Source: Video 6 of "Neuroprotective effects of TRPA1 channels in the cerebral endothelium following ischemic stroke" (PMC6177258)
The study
The authors ask whether TRPA1, a calcium-permeable cation channel, in the endothelial cells lining mouse brain arteries responds to low oxygen and oxidative products, and whether this matters for artery diameter and stroke damage.

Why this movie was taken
It is part of the first characterisation of local calcium signals in this tissue. A cerebral artery from a Tek:Gcamp6f mouse, which makes the calcium sensor GCaMP6f only in endothelial cells (grey; brighter when calcium rises), was cut open and pinned flat, endothelium up. It is filmed with 4-HNE (1 µM), a lipid peroxidation product, in the bath; Video 5 is the same field without 4-HNE. EGTA-AM (10 µM) limits calcium spread inside cells and CPA (30 µM) prevents release from internal stores. Single panel, epifluorescence, 60x objective, 37°C. Recorded at about 30-55 frames/s; the printed clock runs 00:00 to 00:29, read as min:s. No scale bar; the camera field is 512 × 512 pixels at 0.27 µm, about 138 µm wide if uncropped.

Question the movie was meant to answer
What calcium signals, if any, occur in the endothelial cells with 4-HNE present, and where, how often and how large are they?

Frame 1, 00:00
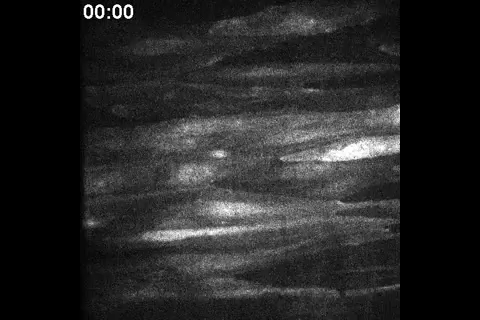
The endothelium of this cerebral artery is a single sheet of thin cells, stretched along the vessel axis as endothelium under blood flow usually is; here they appear as overlapping, tapering spindles. In such cells calcium is kept low by pumps, so one open calcium-permeable channel can raise it sharply just beneath the membrane. In cerebral arteries, TRPA1 is known to concentrate in projections that reach toward the smooth muscle, where its calcium entry opens calcium-activated potassium channels and the resulting hyperpolarization relaxes the muscle. 4-HNE, made when lipids are oxidised, can open TRPA1 by modifying its cysteines. With CPA having disabled store refilling and EGTA buffering diffusion, brief, confined GCaMP6f flashes would most likely report calcium entry from outside.

At this moment the cells differ widely in baseline signal: one tapering cell is very bright along much of its visible length, others are barely above background. This could reflect higher resting calcium, but also unequal sensor expression or greater thickness around nuclei. A compact bright spot, a few micrometres across, sits left of that cell's tip, and another lies near the left edge; either could be an entry site caught open or a fixed bright structure. Only whether they change over time can tell.

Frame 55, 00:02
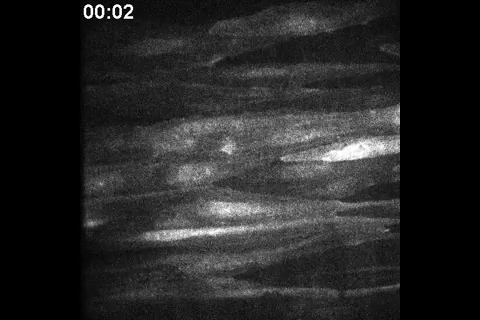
The endothelium is opening and closing separate calcium entry sites. The compact spot left of the bright cell's tip was therefore a live signal: GCaMP6f there holds for about half a second, then falls almost to background as the clock turns 00:01. Moments later a second site appears about 5 µm away. It gains most of its brightness within a few tenths of a second and is still lit at 00:02, with a more irregular outline than the first.

The first site is dark when the second begins and no signal crosses the gap, so this is more likely a separate channel cluster opening than a travelling wave. Just before 00:02 the first site flickers on again, weakly and for a fraction of a second. Whether both lie in one cell is unclear. The fast decay fits channels closing while buffers and pumps clear a small pool of calcium.

Weaker entry occurs elsewhere. The rounded end of a dim cell near the left edge, lit at 00:00, fades before 00:02, and a spot below the uppermost cell flashes near 00:01. The very bright cell and the left-edge spot barely change. TRPA1 is a plausible source, but this recording alone cannot show that, or that 4-HNE caused the openings.

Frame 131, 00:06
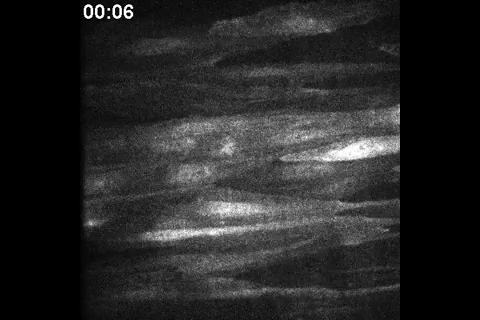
The endothelium keeps calcium high at the second entry site for more than four seconds and reopens the first beside it. At 00:04 to 00:05 the second site's core dips slightly while GCaMP6f signal appears along a diagonal. The far end of that diagonal lies exactly where the first site was and becomes nearly as bright as it had been, so this is the same channel patch opening again rather than calcium spreading outward. By 00:06 the first site has weakened, though not fully closed, and the second is a ragged spot around its original centre. Probably several channels in each patch open in overlapping bursts, with the sensor's slow unbinding smoothing the gaps.

Repeated opening at one place suggests channels held in fixed clusters. That the first site reopens while its neighbour is active could mean that both share a cell or a stimulus, but two sites are too few to exclude coincidence.

Calcium does not invade the rest of the cell or its neighbours, as expected if EGTA captures ions close to their entry point and emptied stores cannot amplify the signal. From about 00:03 the lower edge of the uppermost cell flickers weakly, a possible further site. The left-edge spot shows no clear opening or closing.

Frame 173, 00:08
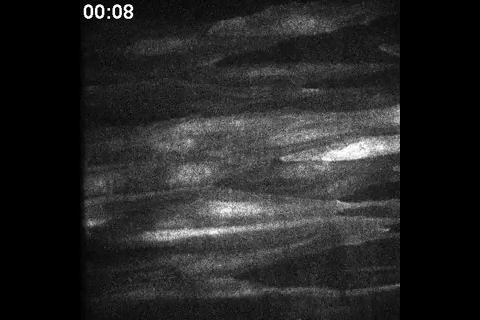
The endothelium shuts down both neighbouring entry sites, in sequence. The second site goes first: its GCaMP6f core falls by more than half as the clock passes 00:07, ending a signal that lasted about six to seven seconds. What lingers is the first site, which has stayed partly active since reopening. It persists for about another second at its original position and is nearly at background by 00:08. The different closing times of patches only 5 µm apart suggest that each is gated separately, even if they share a cell. Sensor lag alone would not separate them.

With 4-HNE still in the bath, closure would fit intermittent gating. In other work, calcium entering through TRPA1 can also inactivate it, through calmodulin (PMC5362816), but this movie cannot separate the two, or identify the channel. Bleaching is unlikely, because neighbouring cells lose only a few per cent of their signal.

A steady spot in the cell left of the pair brightens by about a third for roughly half a second near 00:07, possibly a small opening. The spot on the rounded patch shows no separate event, and the left-edge spot persists.

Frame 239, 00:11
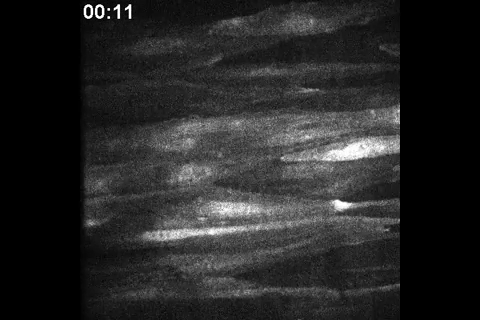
The endothelium opens a strong new calcium entry site, at a narrow, tapering cell margin below the very bright cell and tens of micrometres from the earlier pair. A faint rim marked this margin throughout. As the clock reads 00:11, GCaMP6f there jumps within about half a second to a spot several micrometres across, rivalling the brightest cell. Probably many channels opened nearly together, or a thin process confined the calcium to a small volume. The signal reaches only a short way along the strand, and the neighbouring cell keeps its baseline, as expected with diffusion buffered and stores disabled.

Smaller openings precede it. A spot in the uppermost cell nearly doubles for under a second around 00:09. Right of the margin site, a compact spot rises by about two thirds at 00:09 to 00:10 and closes about a second before the margin opens. The second site of the earlier pair flickers weakly near 00:11. The sheet therefore mixes brief, weak openings with rare strong ones.

Nothing crosses the gaps between sites, which favours independent openings over a spreading signal. A margin could include projections toward muscle, but a face-on view cannot show that, nor identify TRPA1.

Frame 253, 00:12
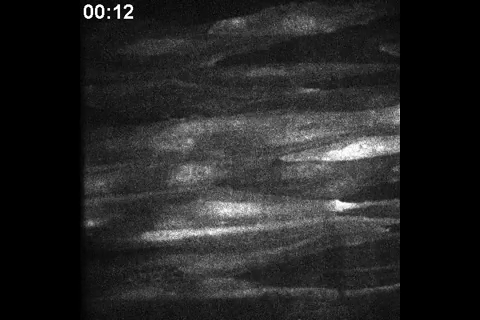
The endothelium keeps calcium high at the margin site for most of another second. GCaMP6f there stays near the brightness of the most intense cell and still reaches only a few micrometres along the tapering strand. Since the first site originally cleared within about half a second, a signal held this long probably needs continuing entry, with channels staying open or reopening in overlap, although slower clearance in a thin process could contribute.

Three weaker sites are active at the same time. Between the elongated bright strand and the bright-centred cell above it, a compact spot about 3 µm across peaks at roughly twice its resting signal and is nearly gone as the clock turns 00:12, about a second after it first appeared. It touches no other active site and probably reports a brief opening of few channels. The spot in the uppermost cell also about doubles, at the same place as its burst near 00:09, so it too behaves as a recurrent entry site. The first site of the earlier pair glows faintly again, at well under half its original rise.

Strong and weak entry therefore coincide in separate cells without one spreading into another, and the resting signal elsewhere is unchanged.

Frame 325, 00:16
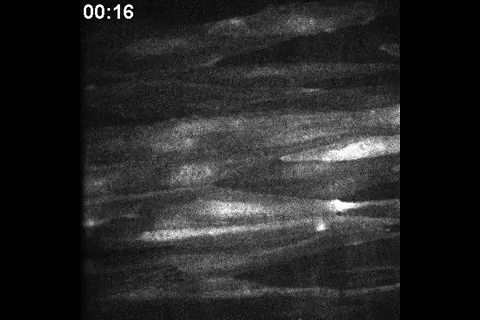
The endothelium opens another strong calcium entry site while the margin site is still active. Between 00:15 and 00:16 a GCaMP6f spot about 4 µm across rises from background within roughly half a second, just below the fading end of the elongated bright strand and about 12 µm from the margin site. No signal bridges the two, and the margin had already been lit for over four seconds, so a separate channel cluster probably opened by chance. A shared trigger or the same parent cell remains possible.

The margin site holds its brightness and raises the strand about 8 µm beyond its core by up to half. A plateau this long, feeding calcium outward, favours continuing entry through overlapping openings, although near-saturation of the image could hide individual closures.

Weaker openings continue. A spot above the very bright cell nearly doubles at 00:14 and is almost gone within a second. Beyond the left end of the elongated strand, a spot in a dim cell begins to rise after 00:15. The uppermost cell's site quiets by about 00:14, then flickers again, while the first site of the earlier pair falls silent. Other cells hold their baselines, so activity remains confined to scattered sites.

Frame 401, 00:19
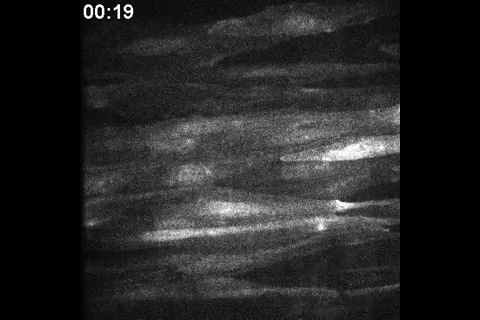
The endothelium begins to let calcium entry wane at both strong sites. At the newer site, GCaMP6f signal first grows from a compact spot up to the overlying bright strand. By 00:17 to 00:18 about 13 µm of spot and strand is raised, and by 00:19 the core has dimmed slightly while the strand stays raised. Spot and strand probably belong to one cell, with sustained entry partly outrunning the EGTA. Further channels along the strand, or a second overlapping cell, could look similar. The margin site declines after about eight seconds, gradually, as if channels were closing a few at a time. The two signals do not merge.

Smaller sites come and go. The spot beyond the left end of the strand doubles, then closes by about 00:17 after two seconds. A spot left of the margin site flashes for under a second at 00:16, and the uppermost cell's site bursts again at 00:17 to 00:18.

Near the left edge, a faint patch nearly 10 µm wide rises from 00:16 to about twice its resting signal. Neighbouring cells keep the same sharpness, so focus is an unlikely cause. Its diffuse form suggests weak distributed entry, or calcium deeper in the cell.

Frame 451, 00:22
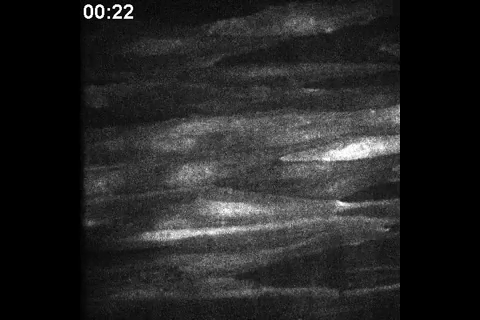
The endothelium closes the newer strong entry site, but not in a single decline: the waning at 00:19 was a partial closure. GCaMP6f there widens and recovers to a spot about 4 µm across as the clock turns 00:20, then fades to background within about a second, leaving little distinct by 00:21. A rebound at the same place supports channels in one patch of membrane closing and reopening, because passive clearance alone would only fall. The site lasted roughly five seconds, close to the second site. The strand above settles as the spot disappears, which suggests that its raised signal was fed by this entry.

The margin site keeps declining slowly. Its core narrows and dims through 00:22 but stays above its original rim, some eleven seconds after opening. The two probably gate independently.

A small new site opens at the upper border of the uppermost cell at 00:20, rises by more than half, dips, rebounds and closes by about 00:21, a small version of the same stop-and-start behaviour. Meanwhile the left-edge spot, steady until now, begins to lose signal. The diffuse patch near the left edge persists to 00:22 and is just starting to fade.

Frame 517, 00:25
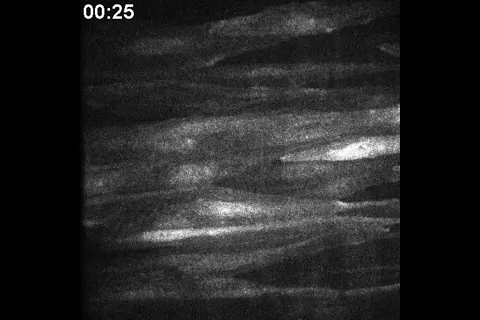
The endothelium is bringing the margin site close to rest, about fourteen seconds after it opened. GCaMP6f there contracts to the small tip where the strand begins and dims gradually, until by 00:25 it is only slightly brighter than the margin's rim. The site rose within half a second but has taken more than six to decay, so many channels probably opened nearly together and then closed or inactivated piecemeal. Slow clearance may add to this: CPA blocks the pumps that refill the stores, leaving mainly plasma-membrane pumps and exchangers to remove calcium. The very bright cell changes by only a few per cent, which argues against bleaching.

Calcium also falls at the left-edge spot, which held steady for some eighteen seconds and now drops to about 60% of that level by 00:24. The texture of other cells stays equally sharp and the tissue does not move, so this looks like a slow local calcium fall, perhaps long-lasting entry shutting off. The diffuse patch farther up the same edge fades by about 00:23, after roughly seven seconds, without ever forming a sharp core. Nearby cells do not dim with it, so a transient calcium rise is likely there too.

No strong new site opens, and the earlier pair stays silent.

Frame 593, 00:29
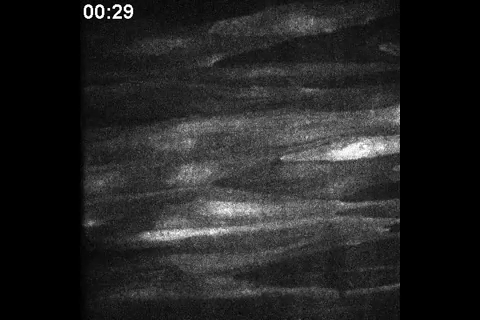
The endothelium completes the shutdown of the margin site. GCaMP6f there shrinks to a small tip through 00:27, and by 00:29 it is hard to tell from the rim, about seventeen seconds after opening. This long, smooth tail fits the last channels closing piecemeal, with slow clearance contributing.

The sheet is not wholly quiet. A spot in a dim cell beside the uppermost cell flashes at 00:28, rising by about half and fading in under a second. The left-edge spot, which had fallen to about 60% of its earlier level, climbs again from about 00:27 and by 00:29 has recovered most of that loss. Other cells show no matching change in sharpness, so focus is an unlikely explanation. Slow entry that shuts off and resumes at one place fits better, though movement of calcium within that cell is possible.

Over 29 seconds the sheet showed four strong, confined entry sites and more than a dozen weaker ones, most lasting from a few tenths of a second to a few seconds. None became a travelling wave, consistent with separate channel clusters gating under buffered, store-disabled conditions. Assigning the activity to 4-HNE needs the same field without it, and assigning it to TRPA1 needs channel block or deletion.

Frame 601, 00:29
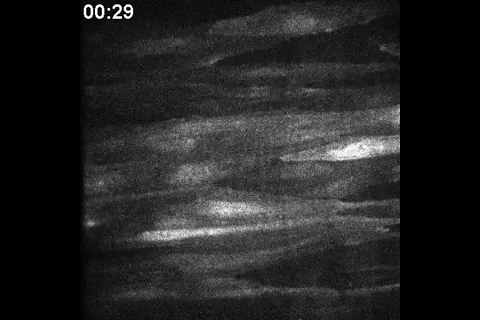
The endothelium opens no strong calcium entry site in the last fraction of a second, and all four earlier ones remain closed, with GCaMP6f at the margin site no longer distinguishable from the strand's own rim. The bright cells hold their baselines, as expected if their steady signal reflects resting calcium, sensor level or cell thickness rather than channel bursts.

The left-edge spot is the exception: it keeps brightening, by roughly a tenth in this short interval, and is back near the level it held early in the movie. The rest of the sheet does not sharpen or shift with it, so local calcium is probably still rising there, more slowly than at the abrupt sites. Slow entry through a few channels would fit, but so would calcium redistributing within that cell.

Quiet this brief at the strong sites does not mean that 4-HNE has stopped acting or that the channels have inactivated. With only four strong openings in about half a minute, gaps of several seconds would be expected from intermittent gating alone.

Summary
The endothelium of this cerebral artery is a sheet of elongated cells that keeps calcium low until channels open. With store refilling disabled by CPA and diffusion buffered by EGTA, GCaMP6f reports brief, confined rises that most likely reflect entry from outside. One site was already lit at 00:00 and closed by about 00:01. A second, about 5 µm away, rose within a few tenths of a second; the first reopened beside it at 00:04 to 00:05, and both had closed by about 00:08. At 00:11 a strong site opened abruptly at a tapering cell margin, held a plateau past 00:16, then decayed slowly until it was indistinct by 00:29. A fourth opened by 00:16 about 12 µm from it, raised part of an adjoining strand, waned, rebounded near 00:20 and was nearly gone by 00:21. More than a dozen weaker sites also appeared, some repeatedly. No wave crossed the sheet, and most cells held their baselines. Separate channel clusters gating in overlapping bursts fit this pattern best. In other work, such entry through TRPA1 leads to muscle relaxation (PMC8151290), but the movie shows no downstream response.

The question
The movie answers partly. With 4-HNE present, local calcium signals occur at about twenty places in 29 seconds, across a field about 138 µm wide. Four dominate. The first lasted about a second before reopening; the others lasted roughly five to seventeen seconds, with cores about 4 to 7 µm across and margin and strand signals stretching to 12 or 13 µm. Weaker sites were smaller, mostly lasted a few tenths of a second to a few seconds, and rose about 1.4 to 2.2 times above rest. The 00:00 frame shows the first site, 00:16 the margin and fourth sites together, 00:22 the fading margin site, and 00:08 a quiet interval. True amplitudes need raw fluorescence, because the margin site nears display saturation. In Video 5, the same field without 4-HNE, the same detection finds about fourteen sites, including one within about 3 µm of the second site, the left-edge spot, and activity in the uppermost cell. Entry therefore occurs without added 4-HNE, and this pair suggests only a modest increase. Other work found that 4-HNE raises TRPA1 sparklet frequency in cerebral endothelium (PMC8151290). Establishing that here needs repeats, and channel block or deletion to identify TRPA1.

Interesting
1. The margin site opened within half a second but took many seconds to decay. Channels may close or inactivate piecemeal, or clearance may be slow in a thin process. The asymmetry is clear; the cause is uncertain. Brief removal of external calcium during the plateau would separate continuing entry from slow clearance. Staining junctions and projections afterwards would show what this margin is.

2. Some sites were used repeatedly. The first site reopened at the same position, a spot in the uppermost cell fired in several bursts from 00:09 to 00:18, and a place near the second site was also active without 4-HNE. Fixed channel clusters, perhaps at projections toward the muscle, would explain this. Recurrence is clear, its structural basis unknown. Longer recordings followed by staining for TRPA1 and projections would test it.

3. Slow, weak signals occurred near the left edge. A diffuse patch nearly 10 µm wide rose at 00:16 and faded by about 00:23, and a steady spot fell to about 60% by 00:24 and then recovered. Other cells kept their sharpness, so focus is unlikely. Weak distributed entry or calcium moving within the cell could explain them. A calcium-insensitive reference dye and fast focal stacks would help decide.

